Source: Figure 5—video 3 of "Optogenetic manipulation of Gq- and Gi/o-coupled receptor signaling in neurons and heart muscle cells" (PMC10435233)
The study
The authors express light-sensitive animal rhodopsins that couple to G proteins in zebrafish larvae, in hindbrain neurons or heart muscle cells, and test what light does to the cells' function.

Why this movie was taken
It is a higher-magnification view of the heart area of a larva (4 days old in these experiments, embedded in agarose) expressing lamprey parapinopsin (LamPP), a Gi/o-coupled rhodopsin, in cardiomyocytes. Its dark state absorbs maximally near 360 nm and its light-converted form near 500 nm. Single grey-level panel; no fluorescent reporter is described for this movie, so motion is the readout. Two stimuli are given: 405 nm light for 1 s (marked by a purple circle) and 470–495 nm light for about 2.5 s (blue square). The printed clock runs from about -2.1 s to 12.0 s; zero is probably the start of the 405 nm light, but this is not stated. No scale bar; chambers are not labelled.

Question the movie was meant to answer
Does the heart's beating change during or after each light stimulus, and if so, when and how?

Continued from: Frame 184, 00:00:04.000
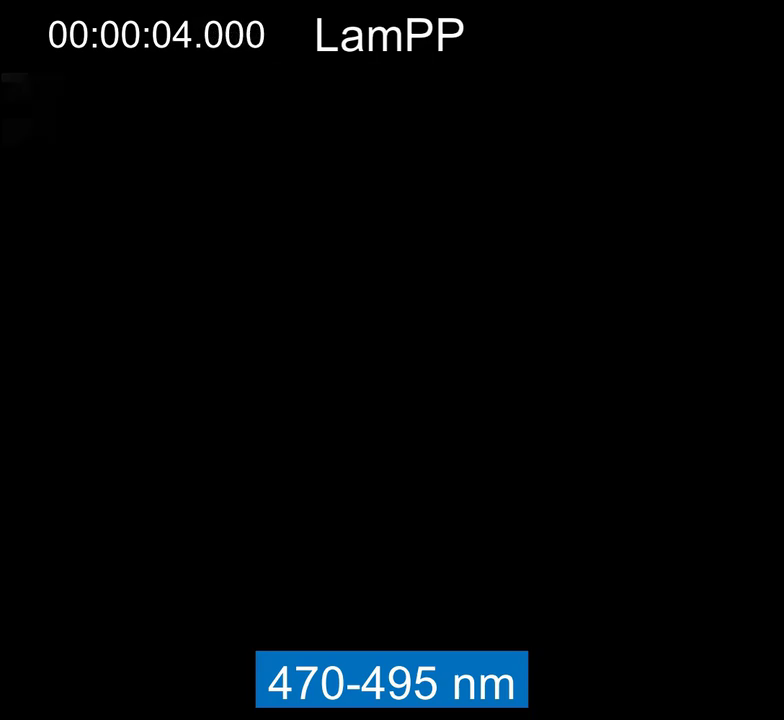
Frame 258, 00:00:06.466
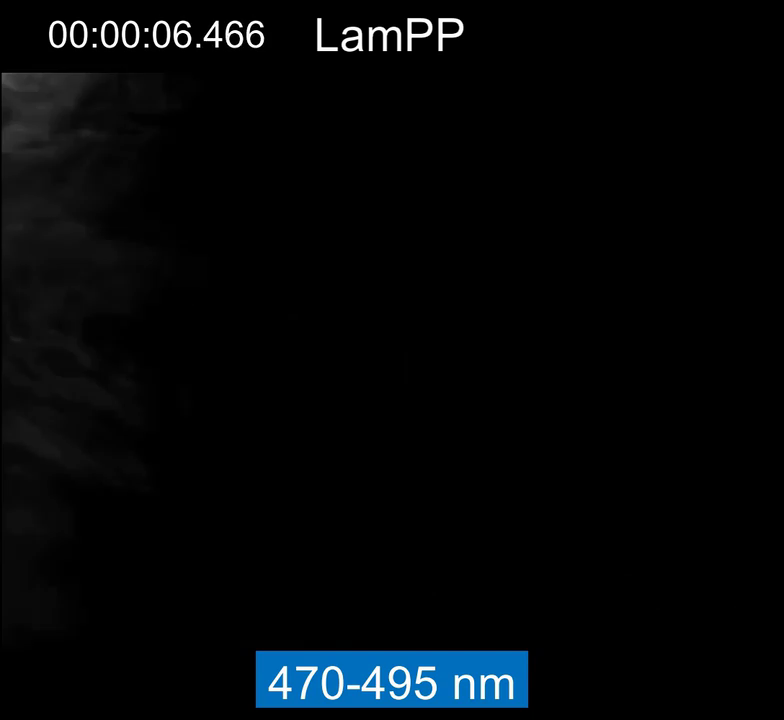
The cardiomyocytes have now had nearly 2.5 s of switch-off light, probably enough to return most active LamPP to its inactive form, but this movie can't yet show whether the heart has restarted. The 470–495 nm marker stays on throughout while the field is almost black. By 6.466 s tissue is dimly visible again only along the side that was last to darken, as expected if the transmitted-light path is reopening, and the chambers are still hidden.

Without active receptor, Gαi should run down its GTP and recapture Gβγ. In other heart cells, GIRK current then falls over roughly a second or less, so pacemaker cells may already be reaching threshold. Any cAMP lowered by Gαi could recover more slowly, so the first beats might come at a reduced rate.

The first beat may therefore pass unseen. If the heart is already moving when it reappears, recovery took no longer than the blackout; if it is still, recovery lags receptor shut-off.

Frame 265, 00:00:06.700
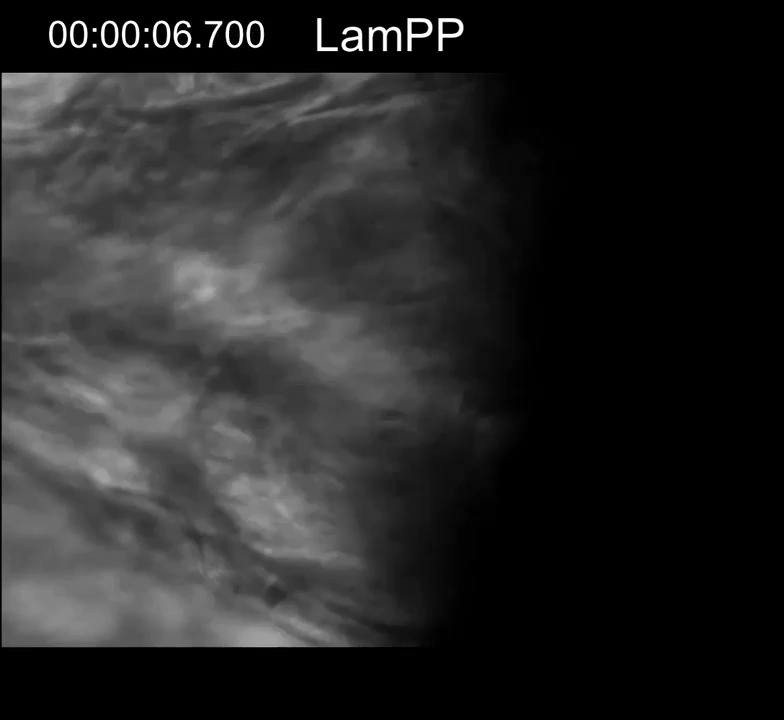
The heart is beating again, seen within about 0.2 s of the 470–495 nm light ending. The marker is last on at 6.533 s, and when the nearer part of the heart reappears at 6.566 s the lower chamber is full and rounded, with its blood-cell-like elements in arcs as during arrest.

In the next view, at 6.700 s, the chamber's curved border beside the neighbouring tissue is lost, pale tissue occupies part of that edge, the arcs are gone and an oblique pale band resembles the beating baseline. The whole larva has also shifted slightly between these views, but the body wall moved without being rearranged, so the change of shape belongs to the heart: the lower chamber has emptied. Unlike the soft views during arrest, no packed cells remain where the chamber was.

Inactivated LamPP has probably let GIRK channels close and pacemaker cells reach threshold again. This is the first contraction that can be seen, but the far half of the heart is still dark and earlier beats may have been hidden in the blackout. Repeated alternation must show whether rhythm is back.

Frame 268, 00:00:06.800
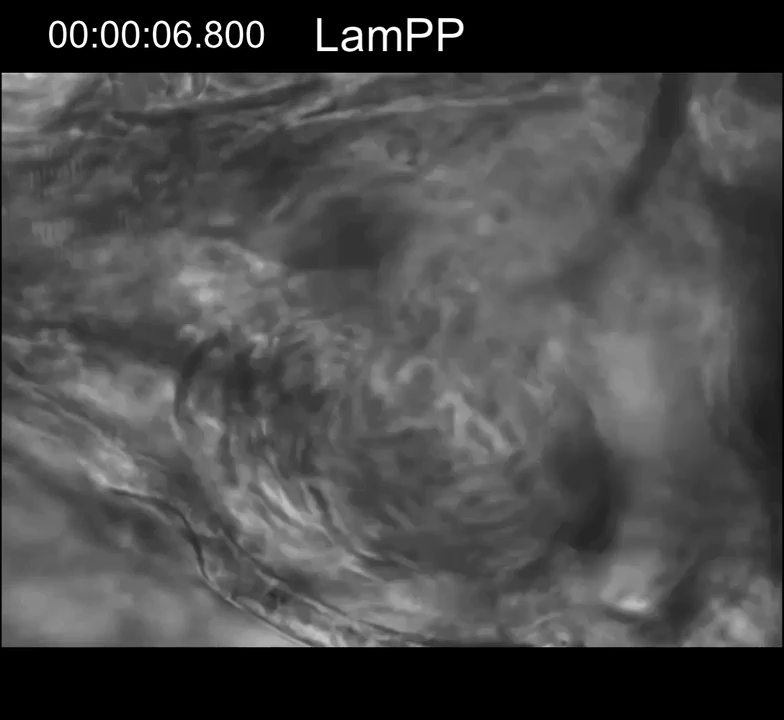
The heart's lower chamber is full again, so it has completed one contraction and refilling about 0.3 s after the switch-off light ended. Through 6.766 s the oblique pale band and long dark strip run across the place where that chamber sat during arrest. At 6.800 s the chamber is broad and rounded there, with blood-cell-like elements packed in arcs, and the dark strip stops at its border. The body wall stays put, so the larva hasn't moved.

The upper chamber has changed too: the dense cells that packed it throughout the arrest are gone, and a pale patch lies beside it. During the arrest both chambers were full; now only one is. The upper chamber has therefore probably contracted and passed its pooled blood on, which takes an active beat and open flow between the chambers. Because only one emptying was visible, it may have needed an unseen beat during the blackout as well.

Enough GIRK current has probably shut off for pacemaker cells to fire, and calcium reuptake then relaxed the lower chamber's myocardium. Further cycles should confirm restored rhythm.

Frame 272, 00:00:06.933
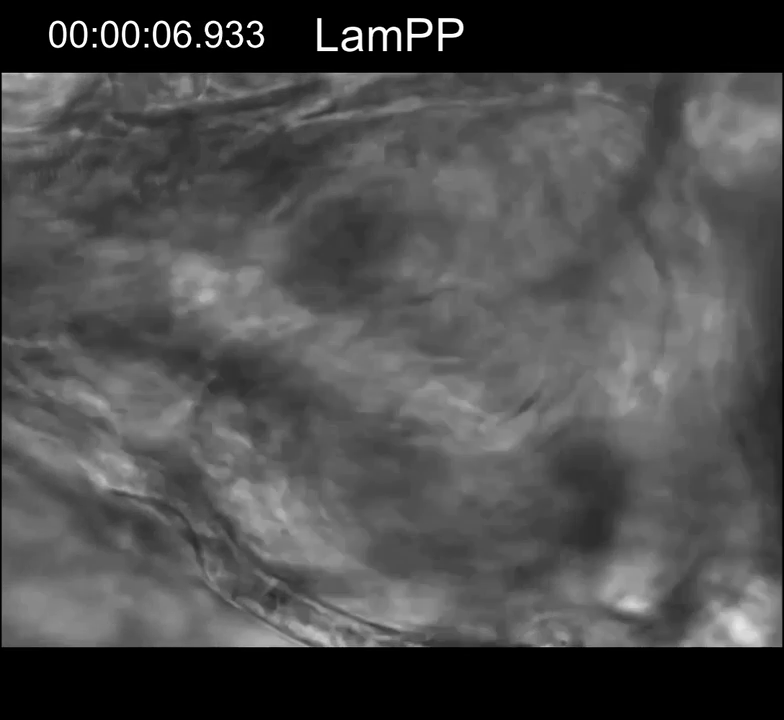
The heart is beating again with repeated cycles: its lower chamber empties for a second time, about 0.4 s after the 470–495 nm light ended. At 6.866 s that chamber is still full and rounded with packed blood-cell-like elements. By 6.933 s its curved border and arcs are gone, and the oblique pale band and long dark strip cross its place. A thin curved edge resembling the one seen during baseline beating lies beside the upper chamber, which looks broad and rounded. The two chambers thus appear to alternate, as atrium and ventricle should when conduction is intact, though I can't tell which is which.

The body wall stays in place and sharp, so neither drift nor blur explains this. Full at 6.566, empty at 6.700, full at 6.800 and empty at 6.933 s give a cycle of about 0.23 s, the same as before any light.

Pacemaker cells are therefore firing at close to their earlier rate, probably because inactive LamPP has let GIRK current fall. Spontaneous recovery during the blackout can't be excluded from this larva alone.

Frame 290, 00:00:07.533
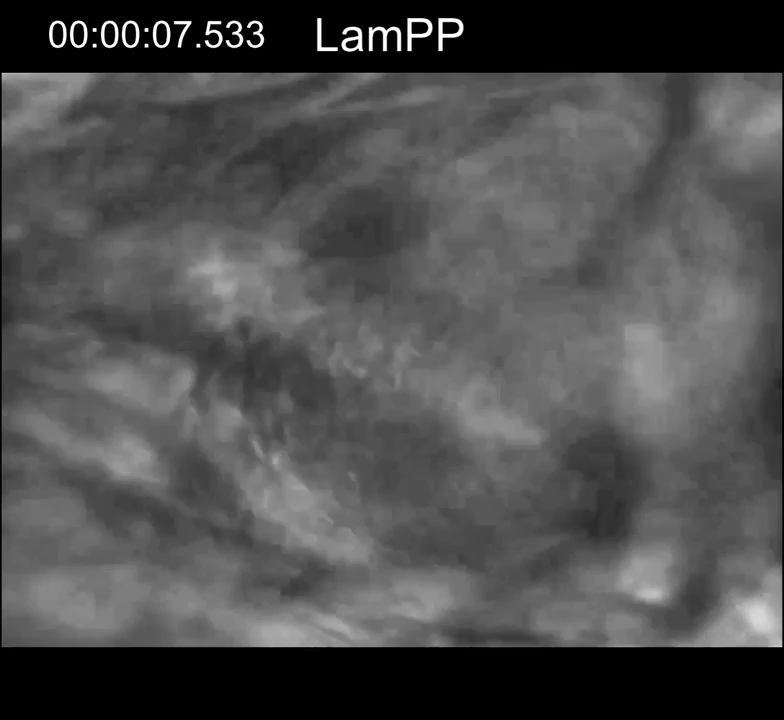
The heart is beating repeatedly again, so the recovery is a sustained rhythm and not a stray contraction. The lower chamber is full at 7.133 s, with blood-cell-like elements streaming or packed in arcs along its wall, and has emptied by 7.233 s while the body wall stays sharp. It then appears to refill, empty and refill at 7.333, 7.433 and 7.533 s. These later cycles are less distinct because detail softens and the whole larva moves back toward its original position, but a compact pale patch beside the upper chamber comes and goes in step with each refilling. Both chambers are therefore probably being activated in sequence through intact conduction.

The two phases swap at every new view, so the cycle is still about 0.23 s, or roughly 4.2 beats per second, the same as the rhythm before light. The restart shows no sign of the slowing that lingering low cAMP might have caused, at least after the blackout. GIRK current has probably fallen enough for regular pacemaking.

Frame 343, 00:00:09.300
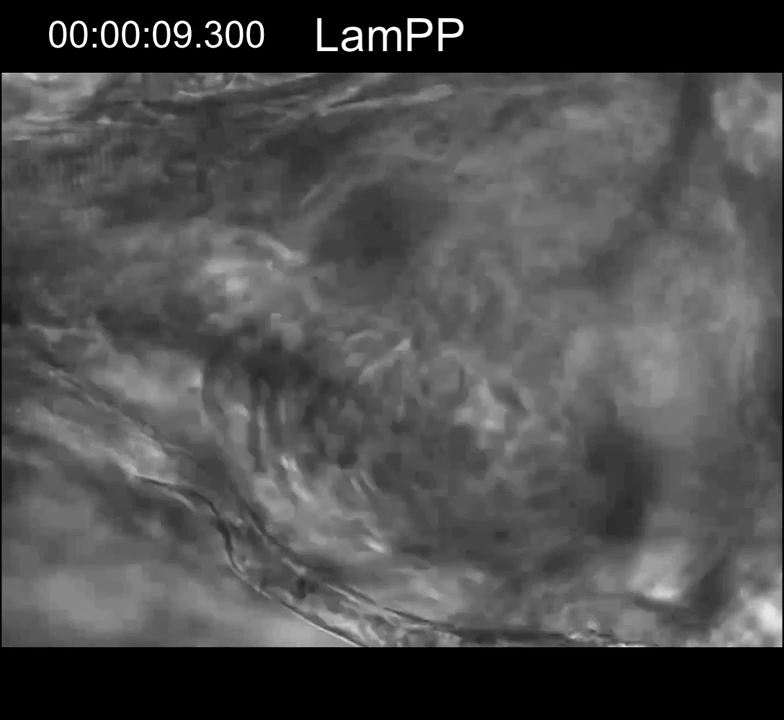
The heart keeps beating without light, now 2.8 s after the 470–495 nm pulse ended, so its recovered rhythm is lasting. Its two phases continue to swap at every new view: the lower chamber is emptied at 8.70, 8.93 and 9.17 s and fills again between, at 8.80, 9.07 and now 9.30 s, with blood-cell-like elements in arcs inside its rounded border. The upper chamber's thin curved edge shows when the lower one is empty and disappears when it fills, so the chambers again exchange blood reciprocally, unlike the arrest, when both stayed full. The body wall is back near its original place by about 7.7 s and then holds still, ruling out larval movement.

The cycle remains about 0.23 s. The lower chamber looks fuller in its filled views by 9.30 s than around 8 s, probably because the beat isn't exactly two views long, so the camera catches a slowly changing phase of each beat. It need not mean that filling has improved.

Continued beating fits LamPP staying inactive in the dark, with too little GIRK current left to silence the pacemaker.

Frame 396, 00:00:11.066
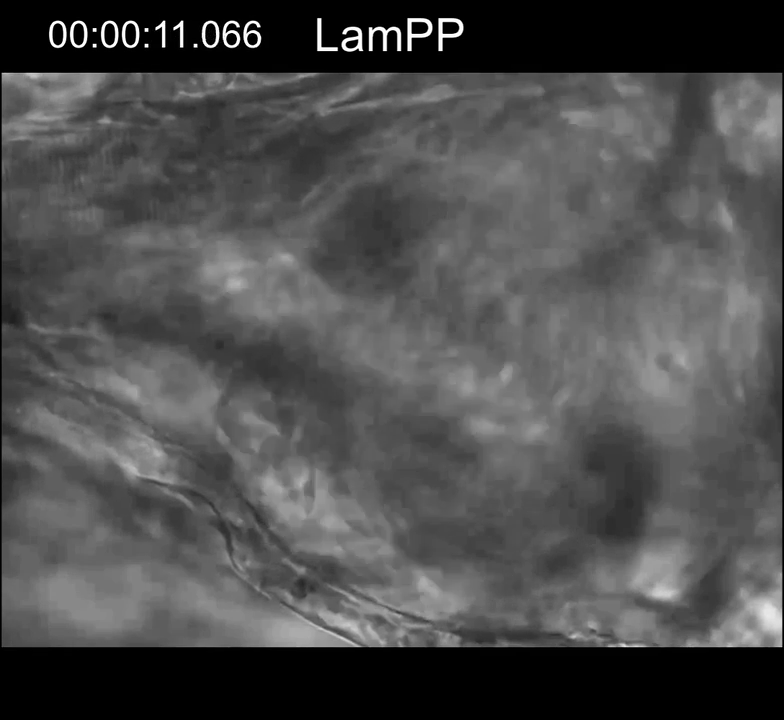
The heart is still beating 4.5 s after the 470–495 nm light ended, with no marker visible, so it has now kept its recovered rhythm for longer than the 3 s dark arrest. Its two phases still swap at every new view, with no missed beat. At first the contrast between them is strong, the lower chamber being full at 9.30 and 9.53 s, with blood-cell-like elements in arcs along its wall, and emptied at 9.40 and 9.67 s. By 11.066 s both phases look less extreme, and short streaks, probably blood cells, lie along the far border of the upper chamber, as expected if the chambers exchange blood. The body wall holds still.

The slow change in how full the chamber looks isn't a slow beat. A heart beating at about 4.2 per second, seen only twice per beat, will show gradually shifting phases of a steady cycle.

LamPP left inactive should impose no renewed GIRK current, letting pacemaker cells keep firing.

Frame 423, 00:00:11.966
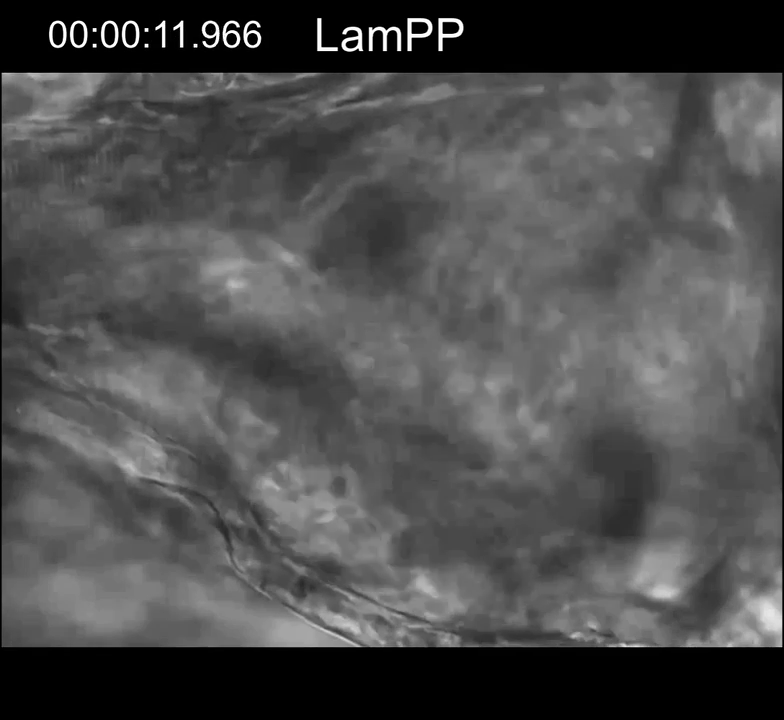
The heart is beating with a regular rhythm, about 5.4 s after the 470–495 nm light ended and with no marker on. The thin curved edge and continuous pale band, which mark one phase of the beat, are present in views at 11.17, 11.40, 11.67 and 11.87 s. In the views between, at 11.30, 11.53, 11.73 and now 11.97 s, they are gone, the band breaks into mottled tissue and the lower chamber is probably refilling. The body wall stays still.

This is the same alternation, with the same two configurations, as before the first light, and the same cycle of about 0.23 s, or roughly 4.2 beats per second. The pacemaker has therefore recovered its rate as well as its rhythm.

A heart that beat before light, stayed still in the dark after 405 nm and restarted around the blue light fits bistable LamPP switching Gi/o on and off. This movie can't identify the channel or exclude spontaneous recovery. In the same study's other movies, however, a LamPP heart given 405 nm alone stayed largely still to 18 s, with only isolated beats, and a barium-treated LamPP heart beat on through 405 nm, as expected if an inward-rectifier K⁺ channel is the brake.

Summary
The larval heart pumps when pacemaker cardiomyocytes near the venous inflow fire and gap junctions spread the action potential, releasing calcium that drives contraction. LamPP adds a light-operated brake through Gi/o, probably by opening GIRK channels. The heart beat in the dark until about 0 s, its wall alternating between two shapes about 4.2 times per second. The 405 nm light came on at 0.000 s and was off by 1.166 s, hiding the heart meanwhile. When visible again, both chambers were broad and full of blood-cell-like elements, and no contraction emptied them in any clear view to 3.766 s; dimming then hid the heart before the 470–495 nm light at 4.000 s. Part of the heart reappeared at about 6.57 s, just after that light ended. The lower chamber emptied by 6.700 s and again by 6.933 s, and the chambers then exchanged blood until the end, at the same rate as before light. Stable active LamPP outlasting its light, then returned to the inactive form, fits this sequence.

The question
The main effect is clear. Beating had stopped by about 1.2–1.3 s and the heart stayed relaxed for about 2.5 s in the dark, some ten missed beats; the views from 1.166 to 3.766 s show both chambers full. Beating was back within about 0.2 s of the blue light ending, seen in the change from 6.566 to 6.700 s, and continued to 11.966 s with a cycle of about 0.23 s, as at baseline. Both light periods hide the heart, so neither the last beat before arrest nor a first beat during blue light can be timed. New views come only about every 0.12 s, two per beat, so the rate is approximate, but another LamPP larva of the study beat at about 4.4 per second before light. This larva alone can't exclude spontaneous recovery. That other heart, given 405 nm without blue light, stayed largely still to 18 s with only isolated beats, which makes the blue light the likelier cause here. After barium, which blocks inward-rectifier K⁺ channels, a LamPP heart beat on through 405 nm while an untreated one stopped; this supports GIRK-type current and argues against light itself stopping the heart.

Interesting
1. Both chambers filled during arrest, and their blood-cell-like elements kept rearranging, faster in the upper chamber than in the lower. Residual venous pressure may distend a relaxed heart, perhaps through an open valve. I am fairly sure of the filling, not of the valve. High-speed imaging of labelled erythrocytes and valve cells would test it.

2. By 6.800 s the upper chamber had lost most of its packed cells while the lower one was full, and the beat already had its baseline cycle. Conduction and pacemaker rate may recover together, with the first beats clearing pooled blood, as expected if GIRK closure matters more than cAMP recovery. Confidence is moderate for the rate and low for the cause, because early beats may be hidden. Voltage or calcium imaging through the blue light, with GIRK block and pertussis toxin, would help.

3. The body wall and heart shifted together from about 3.4 s, reached about 5% of the field's width near 6.57 s and were back near their original position by about 7.7 s. This brackets the blocked light path, so handling of the microscope as the stimulus light was changed is the likeliest cause, though muscle tone or a light response can't be excluded. It matters because whole-larva movement can imitate or hide weak beats during those seconds; a fixed light path would remove it.

